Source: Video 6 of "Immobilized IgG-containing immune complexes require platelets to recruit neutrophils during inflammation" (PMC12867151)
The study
The authors use a microfluidic system with human and mouse blood cells, plus a mouse model of autoantibody-mediated arthritis, to study how neutrophils and platelets interact with IgG-containing immune complexes under flow.

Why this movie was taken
It follows calcium signals in human neutrophils in the microfluidic system. The channel is coated with immune complexes (heat-aggregated human IgG); human platelets are perfused first, then neutrophils at a shear stress of 2 dyn/cm2. Green is the neutrophil signal; from the methods it should be the calcium dye Fluo-4 (brighter when calcium rises), although the caption does not name the dye. Platelets are present, but no separate platelet colour is described for this movie. Single panel, 200x magnification, one frame per second for 3 min, starting one minute after the shear stress was applied. The printed clock is min:sec and runs from 00:01 to 03:01. Scale bar 20 µm. The flow direction is not stated.

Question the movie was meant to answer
What does the calcium signal of individual neutrophils do over time when they are perfused over immune complexes in the presence of platelets?

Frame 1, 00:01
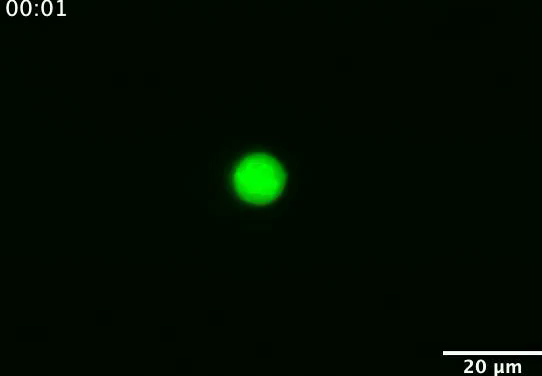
A human neutrophil is meeting a surface that mimics an immune-complex-coated vessel wall: clustered IgG, with previously perfused platelets, under a shear of 2 dyn/cm2, which is in the low venous range. From other work, neutrophils bind such IgG through two receptors that raise calcium differently. FcγRIIa acts through Syk, PLCγ and IP3 to release calcium from the ER, whereas the tailless FcγRIIIb lets calcium in from outside, apparently through TRPM2, without IP3 (PMC8155622). Store-operated channels can then prolong a rise. Calcium in turn supports integrin adhesion, cytoskeletal remodelling, degranulation and oxidant production. Human platelets also carry FcγRIIa, and once activated they can present P-selectin to neutrophil PSGL-1. P-selectin alone can hold neutrophils and, under shear, trigger Syk-dependent calcium release (PMC5291781), so platelets could both capture the cell and activate it. The experiment asks how these inputs shape calcium in one cell over time.

At this moment, one minute into flow, the neutrophil is a nearly smooth sphere about 11 µm across, so it has not visibly spread or polarised. The presumed Fluo-4 signal fills the whole cell and is already strong, brightest centrally, where a sphere is also thickest. Calcium may therefore already be raised, but Fluo-4 is not ratiometric and dye loading varies, so one frame cannot give a baseline. Nor can it show whether the cell is firmly attached or rolling. The platelets are not visible in this channel.

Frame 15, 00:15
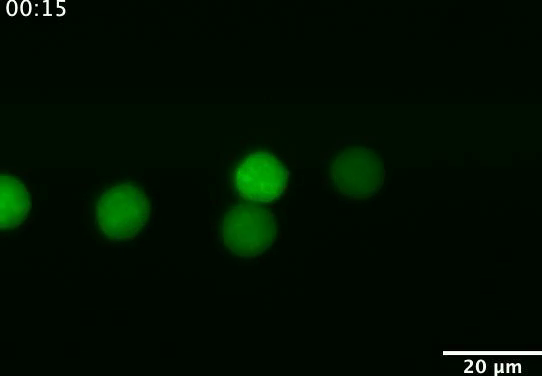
The first neutrophil is firmly arrested, which settles the attachment question: it holds its place and stays round while others move past. Its calcium signal fades steadily from the near-saturated start, losing over a third in 14 s, so it was probably caught near a peak and is now clearing calcium by pumping it into the ER and out of the cell. The nearest upstream arrival keeps its brightness from 11 s to 15 s while the first cell goes on fading, so photobleaching is unlikely to account for much of the fall.

From 7 s more neutrophils enter, and two slip past the arrested cell by 9–10 s, which shows that flow runs toward that side. They advance by a few to about 20 micrometres per second, against hundreds expected for free cells near the wall at this shear, so they are rolling or transiently tethered. Platelet P-selectin binding PSGL-1 is a likely brake, but Fcγ receptors on the IgG could also contribute. By 13–15 s several have nearly stopped, one against the first cell. Most newcomers are dimmer, consistent with lower calcium before full engagement, though dye loading and focus also differ. The cell beside the first brightens slightly, too little to call a calcium rise.

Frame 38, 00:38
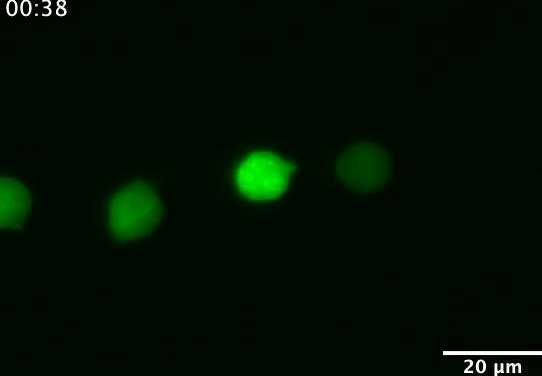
The first neutrophil mounts a second calcium rise: its signal sinks to a low by about 23–27 s, starts recovering by 29–30 s and is near saturation at 38 s. This return supports the earlier fall being real calcium clearance. Continued Fcγ receptor signalling probably drives renewed calcium release and entry, and platelet P-selectin acting through PSGL-1 could do the same. Its neighbour leaves just before the rise, but that may be coincidence.

The arrested cell also pushes out a small cytoplasmic projection on its downstream side. This begins before the calcium rise, so the rise did not start it; it could be a pseudopod or a bleb.

The touching neighbour creeps around it, then breaks away between 28 and 29 s. What appears to be the same cell covers about 30 µm in two seconds, pauses just beyond the downstream cell at roughly 1–3 µm/s, and is gone by 34 s, still dim. Contact alone secured neither arrest nor a calcium rise. The nearest upstream cell becomes angular while creeping about 3 µm, suggesting cytoskeletal remodelling without a matching calcium rise. The downstream cell stays round and dim, so responses are cell-specific.

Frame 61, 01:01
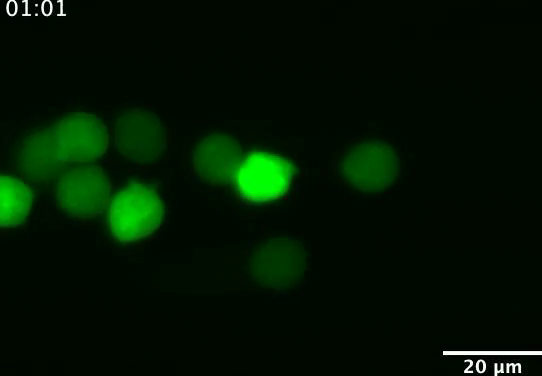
Calcium signalling is now spreading to more of the retained neutrophils, each on its own schedule. The upstream cell that had turned angular brightens progressively from about 51 s, clearly by 57–59 s and further by 61 s, while a small projection grows at its apex. Its shape change therefore came before its calcium rise, which began some 40 s after the cell slowed to a creep. The cell farther upstream brightens sooner, by 39–42 s, and the downstream cell rises modestly after about 49 s, still nearly round. Such staggered timing fits each cell reaching its own threshold rather than answering a shared trigger. That threshold could lie in Fcγ receptor clustering or in platelet P-selectin, which in other work also evokes calcium only after a long latent period under shear (PMC5291781). The first neutrophil stays near saturation for over 20 s, suggesting sustained calcium entry, although saturation would hide small oscillations.

Most newcomers only visit: several pause near arrested cells and are gone within seconds. One settles against the first neutrophil at 47 s and stays, yet remains dim, again showing that contact is not sufficient for prompt signalling. By 61 s a dim group has gathered upstream, perhaps slowed by surface platelets or by L-selectin–PSGL-1 tethering between neutrophils.

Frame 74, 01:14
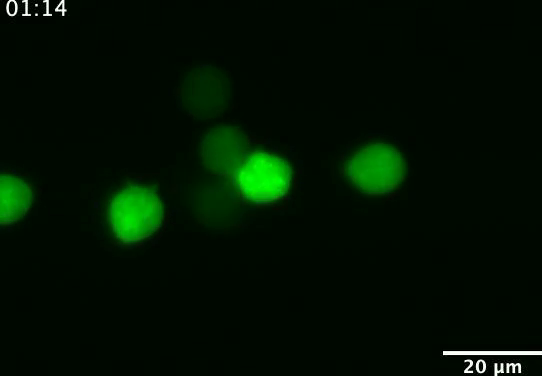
The arrested neutrophils are now in different phases of calcium signalling. The first neutrophil is just leaving its plateau, coming off saturation at 72–74 s as its downstream projection largely withdraws. Calcium clearance is probably overtaking entry, and the cortex is remodelling, though the timing does not show which drives which. The nearest upstream neutrophil peaks at 67–69 s, then loses about a fifth of its signal by 74 s while keeping its projections, so calcium level and shape are not tightly coupled. The cell farther upstream also dims after 67 s.

The downstream neutrophil steps up instead: it brightens gently from about 64 s, jumps by nearly half between 67 and 69 s, then holds. By 67–70 s it has drawn into a teardrop pointing upstream, and its body shifts about 1 µm downstream. This suggests shear pulling on a rear adhesion. In other work, tension on β2-integrin bonds opens calcium entry (PMC9497066), so that load might add to Fcγ receptor or PSGL-1 signalling.

The dim group upstream disperses within 2 s, so it was a passing cluster, not stable recruitment. Another dim neutrophil rolls past at about 2 µm/s without brightening, whereas the neighbour touching the first cell remains held but dim. Slow rolling or retention alone therefore does not promptly trigger a rise.

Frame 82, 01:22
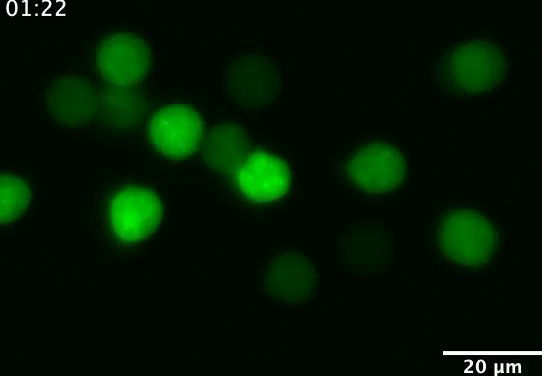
The first neutrophil is now clearing calcium in earnest, losing about a sixth of its signal between 77 and 82 s, while delivery of new neutrophils to the surface surges. Some cells streak past, apparently in free flow, while others roll or slow, perhaps through P-selectin–PSGL-1 or Fcγ receptor bonds. The dim cell lateral to the first neutrophil brakes from roughly 4 µm/s to a slow creep without brightening, so capture again precedes any calcium rise. In contrast, a smooth, round newcomer is already bright at 79 s; what appears to be the same cell skirts the upstream arrested neutrophil and moves on by 82 s. A strong signal therefore does not require stable arrest here; it may have been stimulated upstream, or simply carry more dye.

Among the other arrested cells, the upstream neutrophil withdraws its projections by 82 s while its signal edges up again, so its protrusions are transient despite sustained signal. The downstream cell dims by about a fifth as its teardrop tip shortens. Easing load on a rear adhesion could reduce signalling, but calcium clearance and cortical relaxation could also coincide. The first neutrophil's held neighbour remains dim after more than 30 s of contact.

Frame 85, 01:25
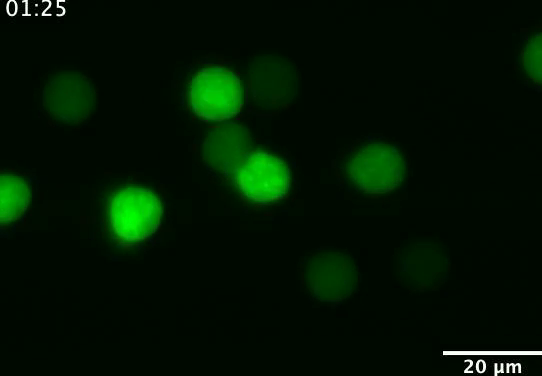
The retained neutrophils now act as obstacles that reshape the rolling of later arrivals. The smooth, bright newcomer meets the first neutrophil's dim neighbour and slows to about 1–2 µm/s, edging laterally around it, then jumps about 8 µm between 84 and 85 s. Physical obstruction could explain the stall, though cell–cell L-selectin–PSGL-1 bonds or wall tethers may add to it; the jump suggests shear carrying it past the obstruction or breaking such a tether. It stays bright and round, so sustained signal has still not secured arrest, and the touched neighbour stays dim, giving no sign that calcium signalling passes between them. The upstream arrested neutrophil brightens by about a tenth, the start of a possible second rise, while the first and downstream cells are steady or fading.

Rolling is similarly intermittent in dim cells: one covers about 9 µm in a second, then drops to roughly 1–2 µm/s, while another speeds up. This fits bonds forming and breaking unevenly. A dim upstream cell has virtually stopped without brightening. Three cells that gather downstream at 84 s have dispersed a second later.

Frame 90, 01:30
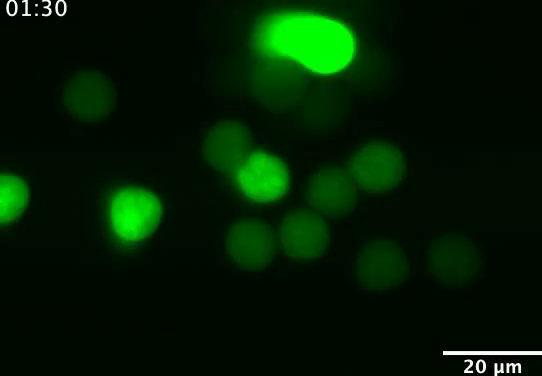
The surface keeps catching neutrophils faster than it activates them. Three dim cells appear around the first neutrophil at 88 s, then slow from roughly 2–6 to 2–3 µm/s by 90 s without brightening. Repeated short-lived selectin or Fcγ receptor bonds probably brake them, perhaps helped by the arrested cells disturbing local flow. The dim upstream cell that seemed almost stopped has not arrested: it creeps at about 0.5 µm/s, then speeds up. The bright newcomer leaves by 86 s, so its high signal never secured arrest.

The arrested cell farthest upstream mounts a second calcium rise, brightening by about a quarter between 86 and 90 s after its earlier plateau had faded, so repeated signalling is not peculiar to the first cell. The downstream arrested neutrophil withdraws its upstream tip by about 89–90 s and dims slightly, consistent with release of a rear adhesion and declining calcium. The first neutrophil and its dim neighbour hardly change.

At 90 s a saturated, bean-shaped body about 20 µm long appears beside several dim cells. It is probably two or more joined neutrophils, or one stretched or damaged cell; one frame cannot establish a calcium rise, and its glare may make nearby cells look brighter.

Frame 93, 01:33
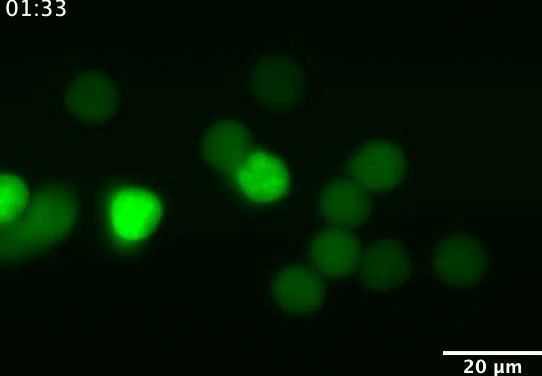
Rolling neutrophils are jamming into a short chain rather than arresting one by one. The three dim cells first speed up, reaching about 2–6 µm/s between 90 and 91 s, and slide obliquely past the first neutrophil. By 92–93 s two of them slow to about 0.5 µm/s, touching each other and spanning the gap between the downstream arrested neutrophil and another slow dim cell. The third, free of that line, still travels about 3 µm/s. Crowding is therefore a likely brake, perhaps with L-selectin–PSGL-1 bonds or wall tethers, and none of the three brightens.

The upstream arrested neutrophil completes a second calcium rise, climbing to saturation by 93 s after its dip at about 75 s. It has also begun to show a diffuse fringe at its margin, suggesting that it is starting to spread while calcium is high, although glare from so bright a cell adds to the fringe. The downstream neutrophil again forms a small upstream point but stays dim, so renewed traction on a rear adhesion, if that is the cause, brings no prompt calcium rise.

The saturated body is gone within 1 s, so it was passing; the very dim cell left beside its path is the lateral one that had braked earlier, still in place. At 93 s a curved, smeared body passes the farthest upstream cell, probably blurred by motion, which may also have lengthened the saturated one.

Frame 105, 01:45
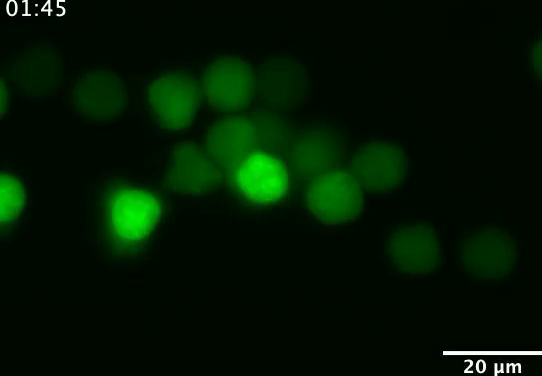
The first neutrophil begins a third calcium rise while the chain of rolling neutrophils breaks up beside it. Its signal bottoms out near 91–95 s and then climbs gradually, reaching about a fifth above that low by 105 s; it is already rising before new cells crowd round it, so overlapping light is not the whole cause. The upstream arrested cell holds saturation until about 101 s and then falls, and the downstream one dims to its lowest as its upstream point recedes, so the three stay out of phase. The lateral dim cell remains held without a calcium rise.

The jam was a temporary brake rather than stable capture. The cell next to the downstream arrested neutrophil leaves between 95 and 97 s. Another stalls against the slow dim cell at about 0.3–0.5 µm/s, then what appears to be the same cell jumps about 19 µm past it between 99 and 100 s. This fits shear breaking the last tether or carrying it around the obstruction. None of them brightens.

By 105 s a new wave has clustered around the first neutrophil. One arrival is dim yet already triangular, suggesting cytoskeletal remodelling or deformation by contact and shear, without a clear calcium rise. Another, moderately bright, slows to about 1–3 µm/s just downstream; the blurred cells are probably above the surface, so not captured.

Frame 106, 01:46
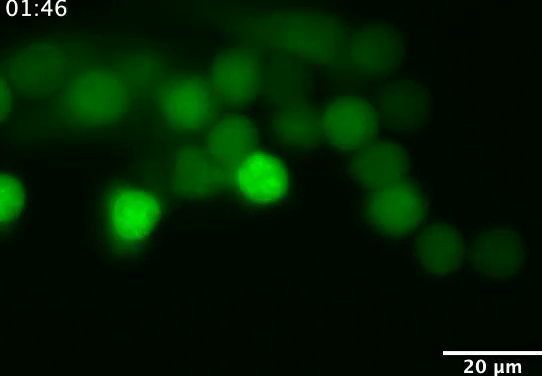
The wave of neutrophils keeps moving through, and cells next to one another travel at very different speeds, as expected if each is held by its own short-lived bonds. If it is the same cell, the moderately bright arrival that had slowed beside the first neutrophil now jumps about 12 µm, sliding past a dim downstream cell that holds its place. A dim cell ahead advances about 5 µm and the one beyond it 2 µm, so the cells line up in a loose chain. Shear probably broke the bright cell's tether, or it slipped free of the crowd. Elongated, blurred cells still pass nearby, probably uncaptured.

The triangular arrival stays pressed between the first neutrophil and its neighbour and is still angular, now squarer in outline, so its deformation outlasts a single frame. It may be squeezed by its neighbours and the flow or be remodelling its cortex, and either way it remains dim. The first neutrophil holds its raised signal, and the upstream one stays bright though declining. One lateral upstream cell looks brighter but also larger and blurred, so overlap could explain it. Crowding has brought no clear calcium rise.

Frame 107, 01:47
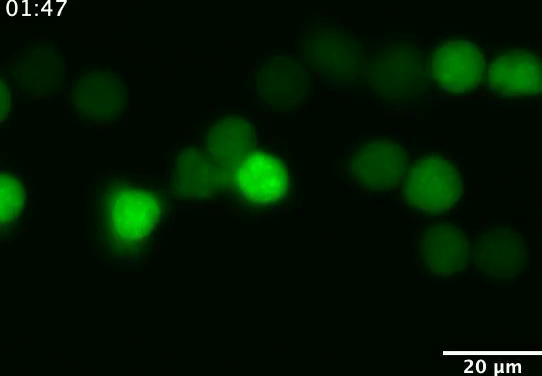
Shear clears most of the wave in one second, leaving a small set of neutrophils on the surface: the crowd was mostly in transit, not captured. The blurred cells and the group beside the first neutrophil are largely gone, whereas that neutrophil, the two dim cells clustered against it and the upstream arrested cell hold position. One of the two dim cells is the angular arrival, which keeps its corners although the crowd around it has gone. Firm attachment therefore looks cell-specific, probably depending on how many Fcγ receptor, integrin or platelet bonds each has formed.

The loose chain comes apart unevenly. The moderately bright cell appears to travel about 9 µm obliquely past the slow dim cell ahead, which creeps only about 1 µm; replacement by another arrival is possible. Two similarly bright cells now lie farther downstream, but they moved too far to be traced.

The lateral upstream cell that seemed brighter is dim again as its passing neighbours leave, so overlapping light, not calcium, probably explains that change. The first neutrophil keeps its raised signal and the upstream one continues a decline that began before the wave arrived, so the wave's departure has no prompt calcium effect.

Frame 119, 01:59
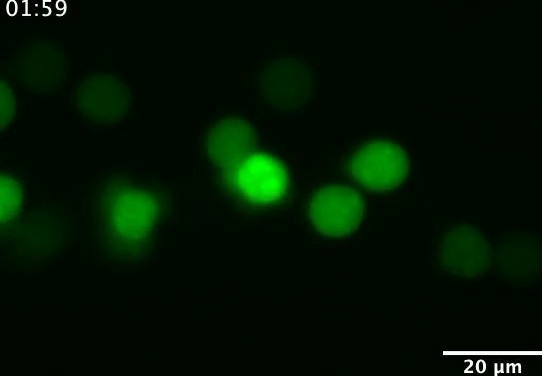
The downstream arrested neutrophil fires a renewed calcium rise while the upstream one winds down, so cells on the same surface remain out of phase. The downstream cell is dim until 115 s, brightens slightly by 117 s and clearly by 119 s across its whole body. Renewed Fcγ receptor or PSGL-1 signalling, with ER release and store-operated entry, probably drives this. A small upstream point is present by 109 s, long before the rise, so tension there is at most a contributor. A moderately bright newcomer slows from nearly 20 to below 1 µm/s and comes close as the rise develops, but brightening has begun before they are near contact, and earlier contacts caused no rise.

The first neutrophil completes its third rise, climbing from about 107 s to near saturation by 116–117 s, and a faint fringe appears round its base, suggesting that it too is beginning to spread. The upstream neutrophil loses nearly a third of its signal while its outline keeps the area it had at its peak, so calcium clearance, not thinning alone, dims it. One of the first cell's two dim companions slides around it, rounding up as it goes, and is gone by 113 s, so it was never firmly arrested; the other stays without a clear calcium rise. The dim downstream pair creeps about 4 µm without brightening.

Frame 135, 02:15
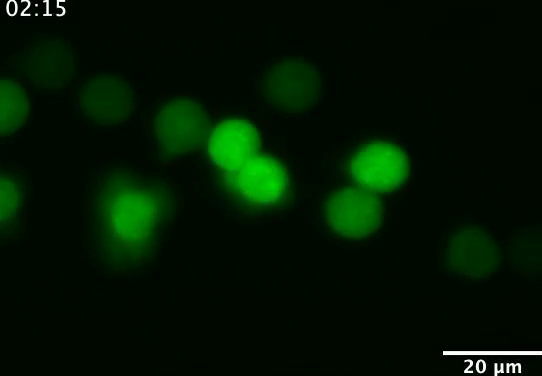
The dim neighbour held against the first neutrophil finally mounts its own calcium rise. It brightens slightly from about 121–123 s, clearly by 129–132 s and strongly by 135 s, across its whole body, while staying round. If it is the same cell since 47 s, it waited about 75 s, so a slowly accumulating signal is more plausible than contact itself as the trigger. That delay cannot separate Fcγ receptor engagement from platelets: neutrophils stuck to P-selectin alone at this same shear also wait about 75 s before calcium rises (PMC5291781). A dim arrival reaches its upstream side only by 132 s, after the rise began; that cell stalls there with a small upstream tail, possibly a tether.

The first neutrophil dims from about 127 s, suggesting clearance is overtaking entry; the touching pair is thus out of phase. The downstream cell completes a short pulse: it peaks at 121 s, loses about 30% by 129 s and is climbing again by 135 s, so its oscillation takes only about 10–15 s. The newcomer beside it slows from about 0.3 to 0.1 µm/s without brightening, whereas other dim cells only pass through. The upstream cell's diffuse fringe widens, consistent with spreading, while its central signal changes little.

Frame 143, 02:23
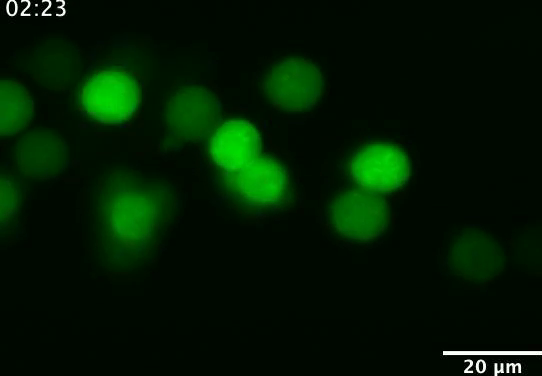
A slow-moving upstream neutrophil switches on calcium abruptly: it is still dim at 140 s, clearly brighter at 142 s and near saturation at 143 s, across its whole, still round body. If it is the same cell throughout, it had crept in view, dim, for about a minute. Such speed fits ER release through IP3 receptors, with calcium entry probably following. Passing cells crowd beside it at 136–139 s and are gone by 140 s, so contact or a tug might have contributed, but Fcγ receptor or PSGL-1 signalling could equally have just reached threshold. The stationary lateral cell, also dim for about an hour-hand's minute of creeping and holding, more than doubles its signal between 135 and 140 s, mostly before a passing neighbour touches it at 140 s, and keeps it after that cell has gone.

The dim arrival creeps about 3 µm along the neighbour of the first neutrophil while its upstream tail lengthens into a thin, knobbed strand that stays nearly in place. This supports a membrane tether anchored at the surface, perhaps by PSGL-1 on platelet P-selectin. Its load brings no calcium rise here.

That neighbour peaks near 140 s, then eases slightly; the first neutrophil also dims a little, and the downstream cell regains its earlier peak by 139 s. Most of the passing wave leaves without stable capture.

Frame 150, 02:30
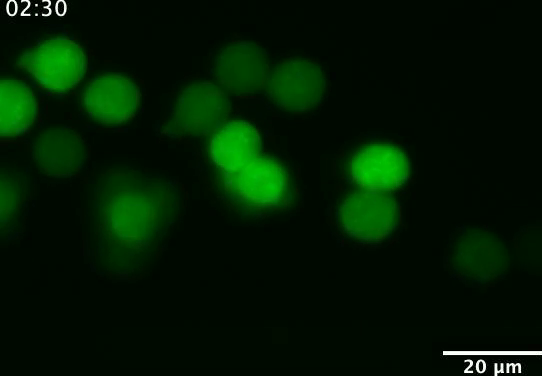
Upstream neutrophils fire one after another, each with its own response. The cell that fired by 143 s loses nearly half its signal by 150 s while staying round and in place. This is much faster than the first neutrophil's long plateau and suggests brief ER release with quick clearance and little sustained entry. A few micrometres farther upstream, a very dim cell, probably the same one throughout, brightens severalfold at 148–150 s. A blurred neutrophil passes beside it at 147 s, so contact could have added to Fcγ receptor or PSGL-1 signalling. Its upstream tail is not new: a faint one was already present some 20 s earlier, so tether load long preceded the rise and was not a prompt trigger. The arrested cell on its other side also brightens gradually. The lateral cell downstream of them fades by about a fifth from its peak, completing a single small pulse as its upstream side becomes pointed.

The tailed cell beside the first neutrophil's neighbour creeps about 2 µm and stays dim, so load alone again brings no rise. Its tail tip has shifted laterally by about 3 µm, so the anchor may be sliding or re-forming. The spread upstream cell dims but keeps its fringe.

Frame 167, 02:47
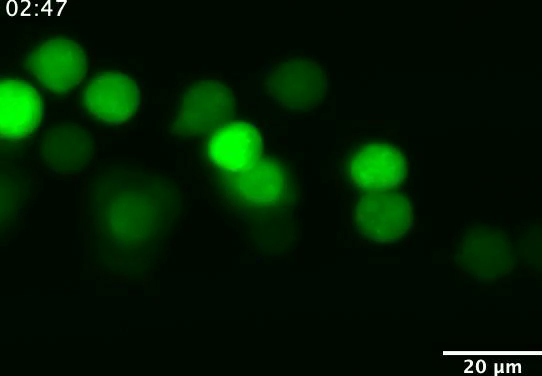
Calcium is now pulsing repeatedly in at least three neutrophils. The first neutrophil's neighbour, which peaked near 140 s, fades to a low around 153–157 s, then climbs to saturation by 162–164 s. The upstream cell that fired by 143 s stays dim from 156 to 164 s, then brightens again by 167 s, so its earlier pulse was not a one-off. The downstream cell, after easing to a low at 157–159 s, rises by about a quarter by 162 s and holds. Cyclic IP3-driven ER release and store refilling, sustained by Fcγ receptor or PSGL-1 signalling, could produce this; bleaching cannot explain the returns.

The cells keep separate clocks. The first neutrophil dims while its touching neighbour peaks, and the arrested cell beside the tailed upstream one nears saturation while the tailed cell only wavers and draws in its tail. The spread cell fades yet keeps its fringe, so spreading persists as calcium declines. A slow dim cell far downstream turns angular with no calcium rise at all, so shape change here does not need one.

The tether beside the neighbour shortens to a broad point as its cell moves about 1 µm and brightens slightly, too little to call a rise. The downstream neutrophil's companion creeps about 3 µm around it; the pair's flash at 156 s coincides with passing cells, so it is probably overlapping light, unlike the later sustained rise.

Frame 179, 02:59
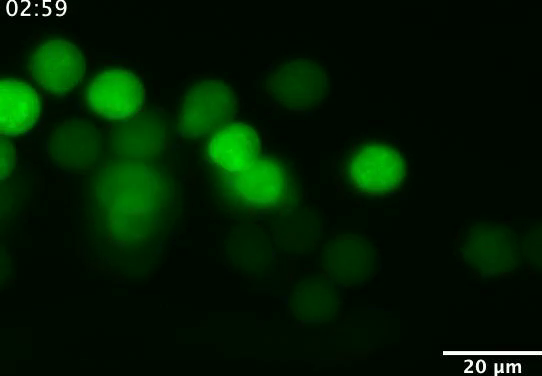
The touching pair's difference narrows from one side only: the first neutrophil's neighbour falls from saturation, losing over a fifth by 179 s, while the first neutrophil barely changes. The first cell's rise of about 5% between 173 and 179 s is too small to call a new pulse, and its flash at 170 s coincides with a passing cell overlapping it. The neighbour's clearance therefore proceeds without a matching response in the cell it touches. The upstream cell that restarted at 167 s sags but keeps most of its rise to 179 s, unlike its earlier brief pulse, so one cell can shift from transient to more sustained signalling, perhaps with more calcium entry.

The tailed upstream cell dims gradually and rounds up by 179 s, suggesting its rear adhesion has released or retracted. The downstream neutrophil loses its companion by 169 s yet stays bright, fading only slowly, so its signal does not depend on that contact.

New dim cells roll past the pair at roughly 2–5 µm/s without brightening; another creeps about 4 µm, then nearly stops, still dim. The spread cell's brightening at 179 s is probably light from an overlapping passing cell.

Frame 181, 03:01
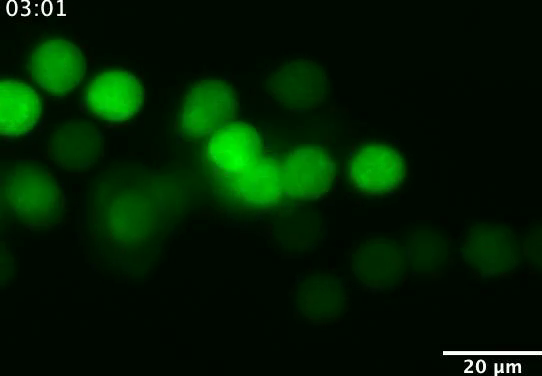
The retained neutrophils end the movie still out of phase: some hold a raised calcium signal while dim cells on the same surface, two of them angular or pointed upstream, do not. The touching pair and the downstream cell stay bright. The cell with the broad upstream point brightens slightly, but blurred passers-by may add light, so no new pulse is certain. The spread cell falls back to dim by 181 s as its overlapping visitor leaves, confirming that its brightening was not calcium.

Delivery continues: a moderately bright arrival, perhaps travelling at about 20 µm/s, appears against the pair at 181 s, too late to judge capture. One dim cell rolls at 2–4 µm/s and another creeps below 1 µm/s, without brightening.

Over the movie, calcium is prolonged in some neutrophils, pulsatile in others and absent in many that roll or pause. This fits cell-specific Fcγ receptor signalling, but also P-selectin signalling from platelets. In the authors' companion movies on immune complexes, nearly all neutrophils streak past when platelets are absent and dozens settle when they are present. Platelets therefore probably make the capture seen here possible, while their direct share of the calcium signal remains open.

